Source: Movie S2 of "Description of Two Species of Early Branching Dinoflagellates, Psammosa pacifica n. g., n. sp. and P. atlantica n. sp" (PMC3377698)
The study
The authors isolated two new free-living, colourless, single-celled flagellates from intertidal beach sand in Canada, grew them with prey organisms, and described them by light and electron microscopy and by gene sequences.

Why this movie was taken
It is part of the basic description of the live behaviour of Psammosa pacifica, from Boundary Bay, British Columbia. It is a low-magnification view of living, untreated, unstained cells; the paper's live imaging used differential interference contrast on a compound microscope with a camcorder. There is one panel and no fluorescent marker; the blue background is not a stain. Cells are about 7-8 µm long and 4-5 µm wide, with two flagella. Cultures were fed a small stramenopile flagellate, so other small cells or particles may be present; the paper does not identify them here. Coloured text and arrows are added by the authors in some frames. No clock or scale bar is visible in the frames seen, and the frame interval and playback speed are not stated.

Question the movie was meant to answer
How do Psammosa pacifica cells move when they swim freely?

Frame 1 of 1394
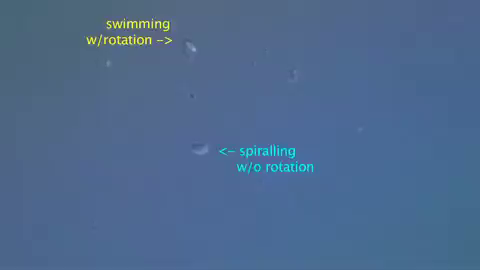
Psammosa pacifica is a colourless, single-celled flagellate that lives between sand grains and eats smaller flagellates, so swimming is probably how it searches for prey as well as how it moves through its habitat. Two flagella drive the cell. In eukaryotic flagella generally, dynein motors slide microtubule doublets past one another, using ATP, and this sliding becomes bending waves. At this size viscosity overwhelms inertia, so a cell stops almost at once when its flagella stop. Any off-axis or unequal thrust also turns the body, which is why many flagellates roll about their long axis and follow helical paths.

The movie asks how untreated cells combine forward travel, body rotation and spiralling. The authors mark two cells as examples: one swimming with rotation, the other spiralling without it. If both belong to this species, the same flagellar apparatus can probably produce more than one gait, perhaps by changing the beat of one flagellum relative to the other.

At this moment the two marked cells are intact, elongated and pointing in different directions, well apart in open fluid. Smaller bodies nearby could be prey, debris or out-of-focus cells. The flagella are not resolved, and a single frame cannot show movement, so the two gaits rest on the labels for now.

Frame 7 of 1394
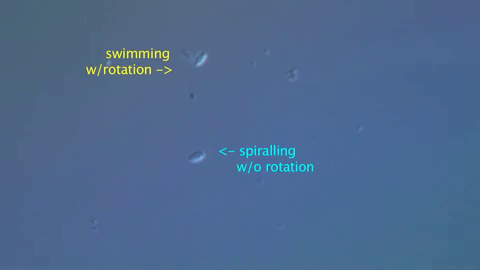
Both marked cells are turning hard while making little headway, so much of their flagellar thrust is now going into reorienting the body. The cell labelled as spiralling swings its long axis from roughly crosswise to nearly upright and then to a slant, yet its centre shifts only about half a body length. That fits a tight curve or helix, probably driven by steadily unequal or off-axis thrust from the two flagella. The cell labelled as rotating moves about one body length. Its outline is briefly short and compact before it is elongated again with a different tilt, so it probably pitched partly toward the viewer, although blur could also shorten it.

The nearby small bodies hold almost the same places, so fluid flow is unlikely to be carrying the cells. Rolling about the long axis is still unproven: in DIC the optics set which edge is bright, so shading alone cannot report roll. The faint shape beside the rotating cell may be another body or a compression remnant.

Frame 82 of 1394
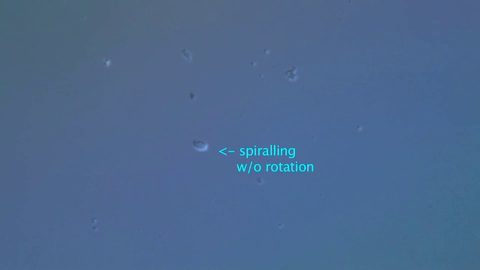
The two gaits now clearly have different outcomes: the rotating cell travels, while the spiralling cell keeps circling on the spot. The rotating cell runs about thirteen body lengths along a nearly straight path, at a steady 0.4 body lengths per frame, then leaves the field. The other cell keeps changing orientation, but its centre stays within about one body length. It appears to circle counterclockwise as viewed, about once every ten frames, with its long axis close to the edge of the loop, so its flagella are driving it forward all the time without net progress.

A likely explanation is how each cell handles off-axis thrust. In many flagellates, rolling about the long axis keeps changing the direction of a turning bias, so it averages into a straight helical path; models of sperm show the same, with a planar asymmetric beat giving circles and a rolling one giving progress (PMC11809349). The traveller looks like a narrow bar for much of its run and a wider curved shape at times, consistent with roll but not proof.

The runner passes about one body length from the circling cell without visible contact, and the circling continues at the same pace. The faint shape beside the runner's start stayed behind, so that was a separate body.

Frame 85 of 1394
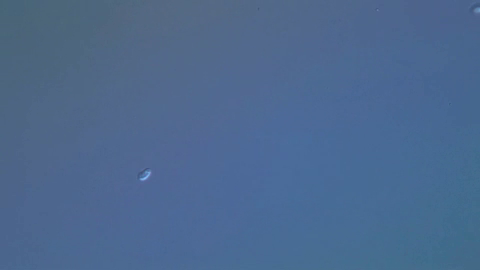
The movie cuts to a different field here, so no cell swam across this interval. The circling cell, every stationary body around it and the label all vanish together, which swimming or fluid flow could not do. The cell now in view therefore cannot be taken as the circling one, and its gait has to be judged afresh from its own path.

This cell is intact and elongated, lying obliquely in nearly empty fluid, with a second body, probably another cell, just entering view at the field's edge. One flank looks slightly indented, giving a bean shape. That could be a depression near where a flagellum emerges; if so, the body is asymmetric, and drag as well as flagellar thrust could help turn it. DIC shading can mimic such a notch, so this is only a guess. With so few small bodies nearby, there is less to obstruct the cell, but also fewer fixed references for checking drift.

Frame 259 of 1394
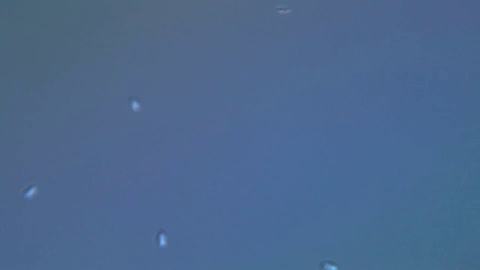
Swimming with rotation again carries cells quickly across open fluid, while the oblique cell is not swimming at all. That cell keeps the same place and tilt as a second cell enters near it, covers some sixteen body lengths at about a quarter of a body length per frame, and leaves. A still neighbour argues against flow carrying the runner. The resting cell could be attached to the glass or idle with weakly beating flagella; the movie cannot tell.

The runner's path bends, and its long axis swings from oblique to upright as its heading turns, so the body roughly follows its direction of travel. Its outline alternates between a narrow bar, a curved shape and a broad faint one, which a rolling bean-shaped body would give, although it also goes out of focus at times. Roll itself still rests mainly on the authors' label.

The movie then cuts to another field, where a labelled runner veers at first, then passes an irregular clump, probably debris, and leaves without stopping to probe or feed. A further cut brings in four bodies: two stay put near the field's edges, while two, probably cells, wander with jerky changes of heading and gain less ground than the runners. A fifth enters at the edge just before the interval ends.

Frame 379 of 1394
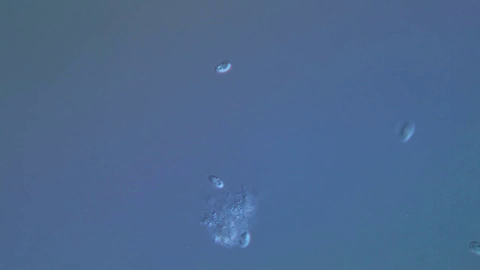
A rotating cell crosses nearly a whole field at an almost constant pace, about a third of a body length per frame for some twenty-six body lengths, so its flagella sustain net thrust without a visible pause. Its overall path is nearly straight, but it zigzags from side to side by a fraction of a body length about every eight frames, or once per three body lengths travelled. That regular sideways swing is what a shallow helix looks like in projection, and it supports roll independently of the label, although a flat weaving path would look similar. Late in the run the outline becomes broad and fainter and then recovers, more likely a change in depth than a wider face alone.

Before the cut to this run, the five bodies differed in activity. Two near the field's edges barely moved. The newcomer swam straight through at nearly half a body length per frame. The two wandering cells kept changing heading, gained about three to five body lengths, and then both came to rest with fixed tilt before the cut. Such unlike movements side by side argue for self-propulsion over flow, and they show that swimming cells can stop without visible contact.

A further cut shows several cells around a granular clump, probably debris with bacteria or prey remains. One cell lies against it and another just beside it. Feeding, attachment or chance are all possible; one view of this field cannot separate them.

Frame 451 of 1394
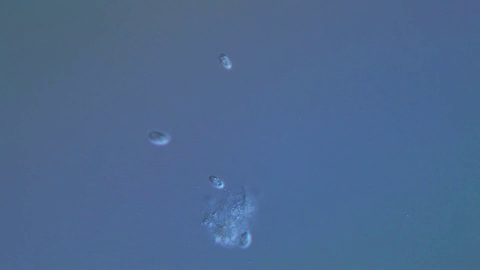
Three behaviours now coexist in one field: one cell turns on the spot, others run, and two rest at the clump, so shared conditions do not impose a single gait. The isolated cell first swivels slowly clockwise, by only about two degrees per frame, while holding its place. It then speeds up over about ten frames until it is circling clockwise at some thirty degrees per frame, with its centre still within about a body length. A companion clip of a resting cell of this species shows the same kind of slow swivel in place with both flagella visible. This cell therefore probably passes from rest into spiralling, as its flagellar thrust becomes stronger or more off-axis, though here its gait carries no label.

One runner leaves; another, first seen at the field's edge, crosses at about 0.3 body lengths per frame, and a third cuts across a corner later. The crossing cell's heading bends and then wavers slightly, and its outline alternates between broad and narrow. A rolling, flattened body on a shallow helix would fit, but depth changes could contribute.

The two clump cells keep their place and tilt even as the runner passes nearby. That favours attachment or rest over chance passage; no engulfment is visible, so feeding remains unsupported.

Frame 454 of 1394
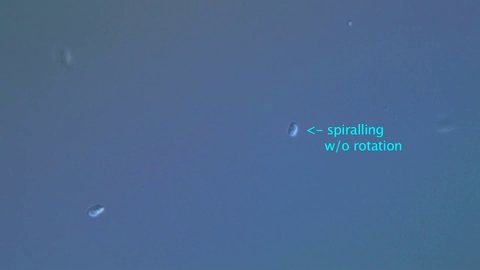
The movie cuts to another field here: the clump and its resting cells vanish together, so none of these cells can be followed from before. The authors mark a second example of spiralling without rotation, which suggests that this gait recurs in the culture rather than being one cell's quirk, unless they filmed the same individual twice. The marked cell is intact and nearly upright in open fluid, with no debris beside it. If it circles here, tethering to a clump would be an unlikely cause, and a steady turning bias from the flagella more likely, though an unseen attachment to the glass would remain possible.

A second sharp, elongated cell lies obliquely some distance away and carries no label, so its path could provide a comparison. Two faint bodies are probably cells outside the focal plane or blurred by motion. No displacement is visible yet, so spiralling rests on the label for now.

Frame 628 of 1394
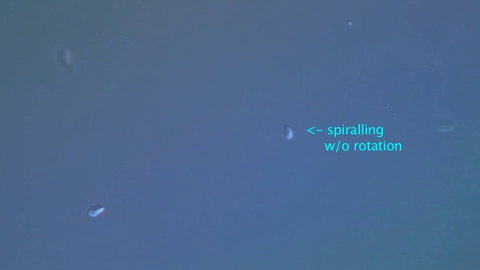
The marked cell keeps circling on the spot, so its thrust turns it without carrying it away. Its long axis passes through upright, crosswise and opposite slants while its centre stays within about one body length. The turning appears to be clockwise as viewed, roughly once every thirteen frames on average, but it is uneven. Twice late in this stretch the cell holds one pose for several frames and then resumes, so the flagella seem to stall briefly or lose their turning thrust. No single end of the cell remains fixed, so a rigid anchor through the body is unlikely, though a loose attachment by a flagellum is not excluded.

The cell stays mostly sharp and elongated throughout, so it turns mostly parallel to the glass and gains little depth; here "spiralling" is nearly a flat loop. That fits a turning bias from the flagella not averaged out by rolling. A nearby glass surface could add to it, as known for bacteria (PMC4438609). The spiralling cell in the first field appeared to turn the other way, so the sense of the loop is not fixed for all cells; a cell showing its opposite face would reverse the apparent sense.

The unlabelled sharp cell rests throughout, ruling out bulk flow but offering no gait comparison. The two faint bodies also hold their places, so defocus explains them better than the motion blur I suggested.

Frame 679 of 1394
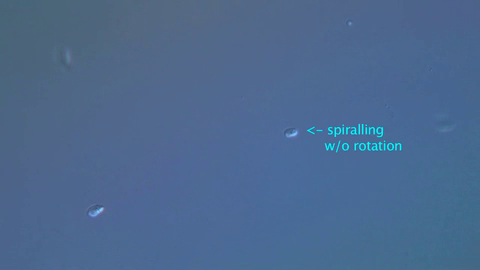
The marked cell is still circling clockwise, at about one turn in thirteen frames and now without stalls, and has made no net headway. Its body lies closer to the edge of the loop than to the radius at most moments: it is upright on the right of the small loop, crosswise along the bottom, and slanted on the left. That is how a cell driving itself along its own axis while constantly veering would look. A cell pivoting on a tether at one end would point along the loop's radius instead, so attachment by a flagellum now seems less likely, although the match is only rough.

The centre's loop is a little narrower than the body is long, so the turning bias must be strong relative to forward thrust. The outline stays elongated and mostly sharp, consistent with one face staying toward the viewer and no roll to cancel that bias. Which flagellum causes the turn is unknown. The unmarked cells stay at rest.

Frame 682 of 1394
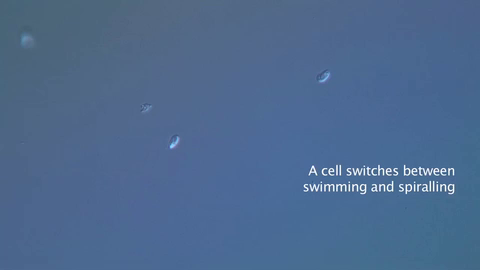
The movie cuts to a new field here, since the circling cell and all its resting neighbours vanish together, so no switch has yet been seen. The authors' caption now says that one cell alternates between swimming and spiralling. If a single tracked cell does so, the gaits are reversible states of one flagellar apparatus, not fixed differences in body shape or damage between individuals. That would strengthen the idea in my first note.

A switch would probably need a change in how one flagellum beats relative to the other, turning roll on or off or altering the turning bias. In *Chlamydomonas*, calcium changes flagellar waveform and the balance between flagella; whether *Psammosa* uses it is unknown. Alternating runs with loops could let a predator search locally and then relocate, though that is a guess.

Two sharp elongated cells lie in open fluid, with a smaller granular body near one, perhaps prey or a tilted cell, and a defocused body farther off. No arrow identifies the switcher, so only a continuous path can.

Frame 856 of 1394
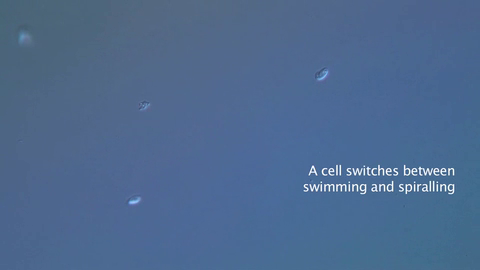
The switching cell is now identified by its behaviour: of the two sharp elongated cells, only the one near the granular body moves, while the other keeps its place and tilt. It works through rest, brief tight turning and sustained swimming. At first it holds still; then it makes a short burst of tight turns within about one body length, apparently counterclockwise. It shifts less than two body lengths and rests again at a fixed tilt. A second tight turn, also apparently counterclockwise, leads straight into a run.

The run lasts to the end of this stretch, about twenty-two body lengths at a quarter of a body length per frame. It does not go straight: the cell sweeps through nearly two wide clockwise circles, each about four body lengths across, so it ends only a few body lengths from its start. The tight turns and the wide circles therefore seem to run in opposite senses. That is hard to explain if the wide circle is only a weaker version of the same turn.

Because this is one intact cell under constant conditions, reversible changes in flagellar beating are more likely than damage or fixed body shape. Still neighbours exclude flow. The cell leaves the granular body without visible contact, so nothing suggests that prey triggered the change.

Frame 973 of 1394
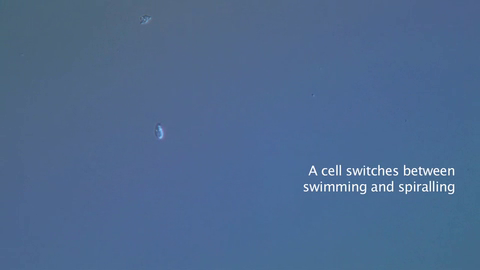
The switching cell finishes its run with one more wide clockwise circle and then comes to rest, so the stop leads into a third state and not straight into a spiral. The granular body and the other cells all shift together by the same amount, so the stage was moved, probably to keep this cell in view. Measured against the granular body, the cell swims about eleven body lengths around a circle a little over three across, and then halts within a few frames.

For most of the remaining time it holds one oblique tilt and drifts less than a tenth of a body length per frame, which is rest and not unseen loops. Twice it breaks this rest for about nine frames: the outline shortens to a compact bright spot, seen nearly end-on, swings upright, and lengthens again. The first time it returns to its old tilt, the second time it settles nearly upright. The cell has probably tipped out of the plane of the glass, as if its flagella gave a short burst of thrust. In another flagellate, an alga with eight flagella, quiet stops alternate with short bursts and runs as distinct flagellar states (PMC7616082); whether Psammosa works this way is unknown.

The cell is well away from the granular body, so contact with it did not cause the stop.

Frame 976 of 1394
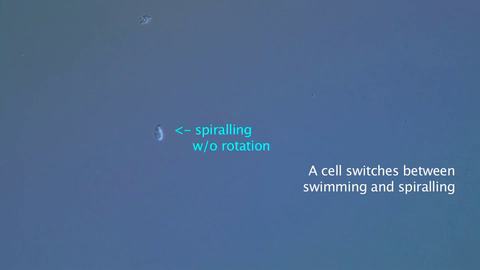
The switching cell is still almost at rest, although the authors now label its state spiralling without rotation. It keeps the nearly upright tilt it settled into, and shifts less than a tenth of a body length, roughly along its long axis, while the granular body stays put. The movement here therefore does not show circling; the label may simply mark the bout that is about to be shown, or the authors may count this idle phase as part of it.

If the label holds, the cell that was travelling shortly before will use the same gait marked in two earlier fields, so spiralling is probably a temporary state of an intact cell. A sequence of changing tilts around a fixed centre would test this; a constant tilt would mean that the rest goes on.

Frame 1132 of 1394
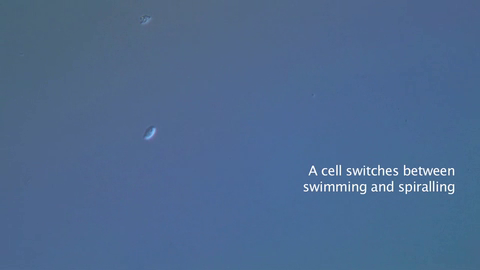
The switching cell goes from rest into a sustained spiral: after about nine quiet frames it lurches sideways, is briefly seen almost end-on, and then circles steadily. It makes about fourteen turns, roughly one every ten frames, counterclockwise as viewed, while its centre stays on a loop less than one body length across. Its long axis keeps close to the edge of the loop, so the flagella are driving it forward at about a fifth of a body length per frame while constantly veering. The granular body does not move, which argues against flow or stage movement.

The cell looks narrow and bright whenever it returns to one slant, and broader and fainter at the other. DIC shading depends on orientation, so this is probably the optics acting on a turning body, and it is no evidence of roll.

A cell that swam in wide clockwise circles thus makes tight counterclockwise ones, without visible damage. This supports a reversible change in flagellar beating, and it suggests that the two kinds of curve have different causes. The spiralling label has now gone, and the last step leads off the loop by over half a body length. It could begin a new run, but it leaves the cell close to its start, so a return to swimming is not yet shown.

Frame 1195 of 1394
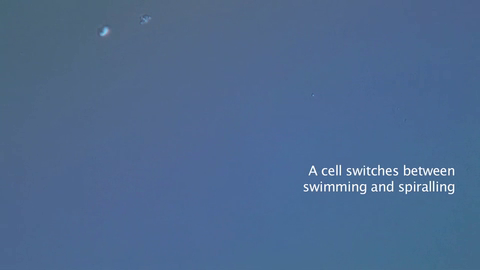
The switching cell leaves its spiral and swims again, so with the earlier stop the movie now shows it both ending and starting a run. This makes a reversible change in flagellar beating much more likely than injury. The cell travels about twelve to thirteen body lengths at nearly a quarter of a body length per frame, while the granular body stays still, ruling out flow.

The course is a broad arc, several body lengths across, and it bends clockwise, as the earlier runs did. At the exit the path first carries on the spiral's counterclockwise turn and then reverses its bend, so the run is not simply a loosened spiral. One possible reason is that rolling averages out the turning bias that makes the tight loop, and something else then bends the path; nearby glass does this to rolling bacteria (PMC4438609). The long axis follows the heading through most of the arc, and its changing outline fits roll, although the authors' rotation label remains the stronger support.

Near the end the cell slows and curls counterclockwise again within about one body length, more than two body lengths from the granular body. That is the sense of its earlier spiral, so it is probably starting another.

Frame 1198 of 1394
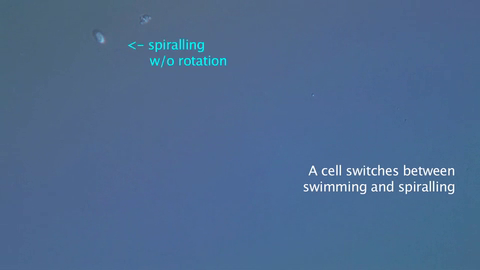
The switching cell is veering sharply again with little headway, and the authors now mark this as a second bout of spiralling without rotation. Its long axis swings from one slant to nearly the opposite one while its centre moves only about half a body length, and the granular body stays put. This supports my suggestion that the slowing and curling at the end of its run was the start of another spiral. If the label holds, one tracked cell has gone from spiral to swim and back, and the new curl has the same counterclockwise sense as the old spiral. That would be expected if the same turning bias returns whenever roll stops.

This bout follows directly from swimming, whereas the earlier one followed a rest, so a spiral can be entered from either state. The body changes from a curved bright shape to a fuller oval, which could be DIC shading or some roll or pitch during the transition. One swing does not yet show a closed loop.

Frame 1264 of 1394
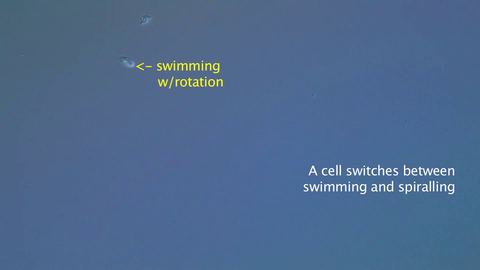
The switching cell completes a second spiralling bout and then, by the authors' label, returns to swimming with rotation, so the change of gait is repeatable in this one cell. The bout begins with one slow, wide loop lasting about twenty frames, a little over one body length across, whose counterclockwise course can be followed step by step. It then tightens and speeds up to about one turn in ten frames, the pace of the first bout, for three or more turns. The loop's centre drifts by less than one body length while the granular body stays still, so flow is not the cause. A loop that changes size and speed like this means that the turning bias, the thrust or both vary during a bout, so a spiral need not be steady.

At the end the cell leaves the loop and covers about two body lengths in six frames, tilting over and looking fainter, which could be roll or depth. These steps are the first of a possible run, but so few cannot establish one. It moves away from the granular body without contact, so the trigger remains unknown and may be internal.

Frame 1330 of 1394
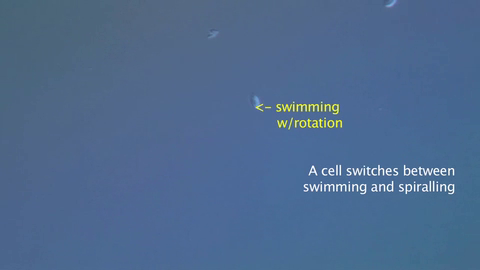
The switching cell is now in a sustained run, so the steps after its second spiral did begin swimming. Measured against the granular body, to correct for stage movements, it covers about twenty body lengths at close to a third of a body length per frame. Another cell appears at the edge only because the stage moved; it stays fixed relative to the granular body, which excludes flow.

The run closes a clockwise loop about five body lengths across, returns almost to its start, and then continues past it. The long axis mostly follows the path, as in spiralling, but on a much wider circle and in the opposite sense to the spiral it has just left. Its earlier runs also curved clockwise, so this is a consistent habit of the cell when it travels.

My account of roll as a straightener is therefore too simple: a turning bias fixed in a rolling body should give a helix around a straight or gently bent axis. Roll may be partial or uneven, or the nearby glass may bend the rolling cell's path, as known for swimming bacteria, where the body's counter-rotation against a wall sets the sense of the circle (PMC4438609). The changing outline fits roll but does not prove it.

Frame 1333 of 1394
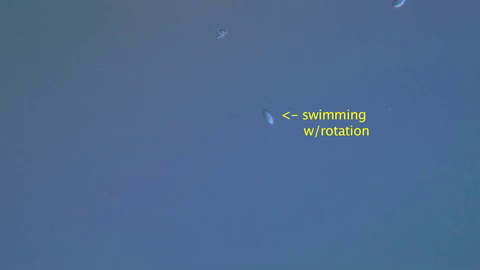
The switching cell is still swimming, and its flagella are sustaining thrust at about the pace of the whole preceding run. Once a further stage movement is subtracted, using the granular body and the neighbouring cell, which shift together, it advances about one body length in three frames. The previous run averaged close to a third of a body length per frame.

The cell moves roughly along its own long axis and keeps nearly the same tilt, whereas in its spirals much of the motion went into changing tilt around a fixed centre. Turning is therefore weak relative to forward thrust at this moment. This stretch is too short to show whether the wide clockwise curve continues.

The cell's outline looks sharper, but so do the granular body and a small particle, so a change in focus or less motion blur is likelier than roll. Rotation here still rests on the authors' label.

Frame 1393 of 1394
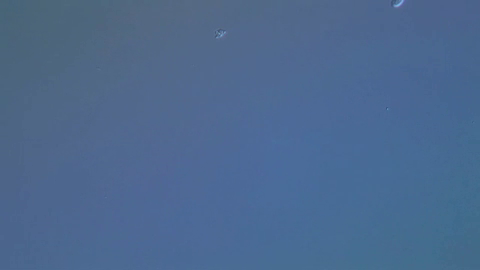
The switching cell keeps swimming and bends clockwise once more, as in every run it has made. It goes down, across and back up over about eighteen body lengths, at nearly 0.4 body lengths per frame, its fastest run yet. The still granular body and neighbouring cell rule out flow. The long axis turns with the path, so flagellar thrust stays largely aligned with the body while the path keeps bending mildly. Partial roll or the nearby glass could produce this bend. The outline alternates between broad and narrow, which fits roll without proving it.

The cell then passes little more than one body length from the granular body, with no visible contact or pause, and reaches the edge of the field, blurring as it goes, so it also changes depth. It is gone about fifteen frames before the movie ends, having swum out of view. The pair of gaits, and the resting state between them, are well supported by this cell's repeated switching; the flagellar change behind it, and its trigger, remain unseen.

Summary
*Psammosa pacifica* swims with two flagella, and how their thrust is directed probably decides whether a cell travels or circles. In the first field, a cell labelled as rotating ran about thirteen body lengths and left, while a cell labelled as spiralling circled on the spot (frames 1–82). Further runners crossed other fields, two wandering cells came to rest (85–379), and another went from a slow swivel in place into fast circling while two rested at a clump (379–451). A second labelled spiraller turned through a loop narrower than its body, with two brief stalls (454–679).

From frame 682, one tracked cell moved between three states. It rested and made short tight turns (682–766), swam almost three wide clockwise circles (766–907), and rested with two brief tips out of the plane (907–985). It then spiralled counterclockwise about fourteen times (985–1129), swam a clockwise arc (to 1183), spiralled counterclockwise again (to 1258), and ran in wide clockwise curves until it swam out of the field (1258–1378). Reversible changes in flagellar beating would explain this, with roll during runs averaging out the bias that makes the tight loop. The flagella were not resolved, so that mechanism is inferred.

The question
The movie answers the question well for the paths and only partly for rotation. Free-swimming cells use two gaits: sustained travel at about 0.25 to 0.5 body lengths per frame (7–43, 91–163, 298–376, 766–907, 1129–1183, 1258–1378), and circling within about one body length, about once every ten to thirteen frames (1–82, 454–679, 985–1129, 1225–1258). Rest is a third state between them. One cell clearly alternates among all three. Still neighbours or the still granular body exclude flow. Body rotation during travel rests mainly on the authors' labels, supported by one straight runner that zigzags about every eight frames, as a shallow helix would (298–376). Flagellar beat, true speed in time units, rotation rate and the trigger for switching cannot be read.

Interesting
1. The switching cell's runs all curve clockwise in the image, while its labelled spirals turn counterclockwise (766–1378). The wide curve is therefore probably not a weakened spiral; the glass may bend the path of a rolling cell, as it does for bacteria (PMC4438609), or the cell may show another face. I am confident of the opposite senses in this cell, but not of the cause. Three-dimensional tracking near and far from glass would separate these.

2. The switching cell changed state without visible contact with the granular body (907–985, 1129–1264). Switching may be internally timed, helping a cell alternate local search with relocation. Confidence in this is low, since chemical cues are invisible. Bout durations with and without prey, plus high-speed flagellar imaging and calcium manipulation, would test it.

3. Cells enter and leave rest during filming: two wanderers stopped (by 292), the isolated cell sped up from a slow swivel (379–451), and the tracked cell rested before a spiral (907–985). A companion clip of a resting cell shows a similar slow swivel. I am confident that rest is reversible, but its purpose is unknown. High-magnification imaging of the flagella during such starts and stops, and gentle flow to test adhesion, would show whether the cell is held to the glass or idling.

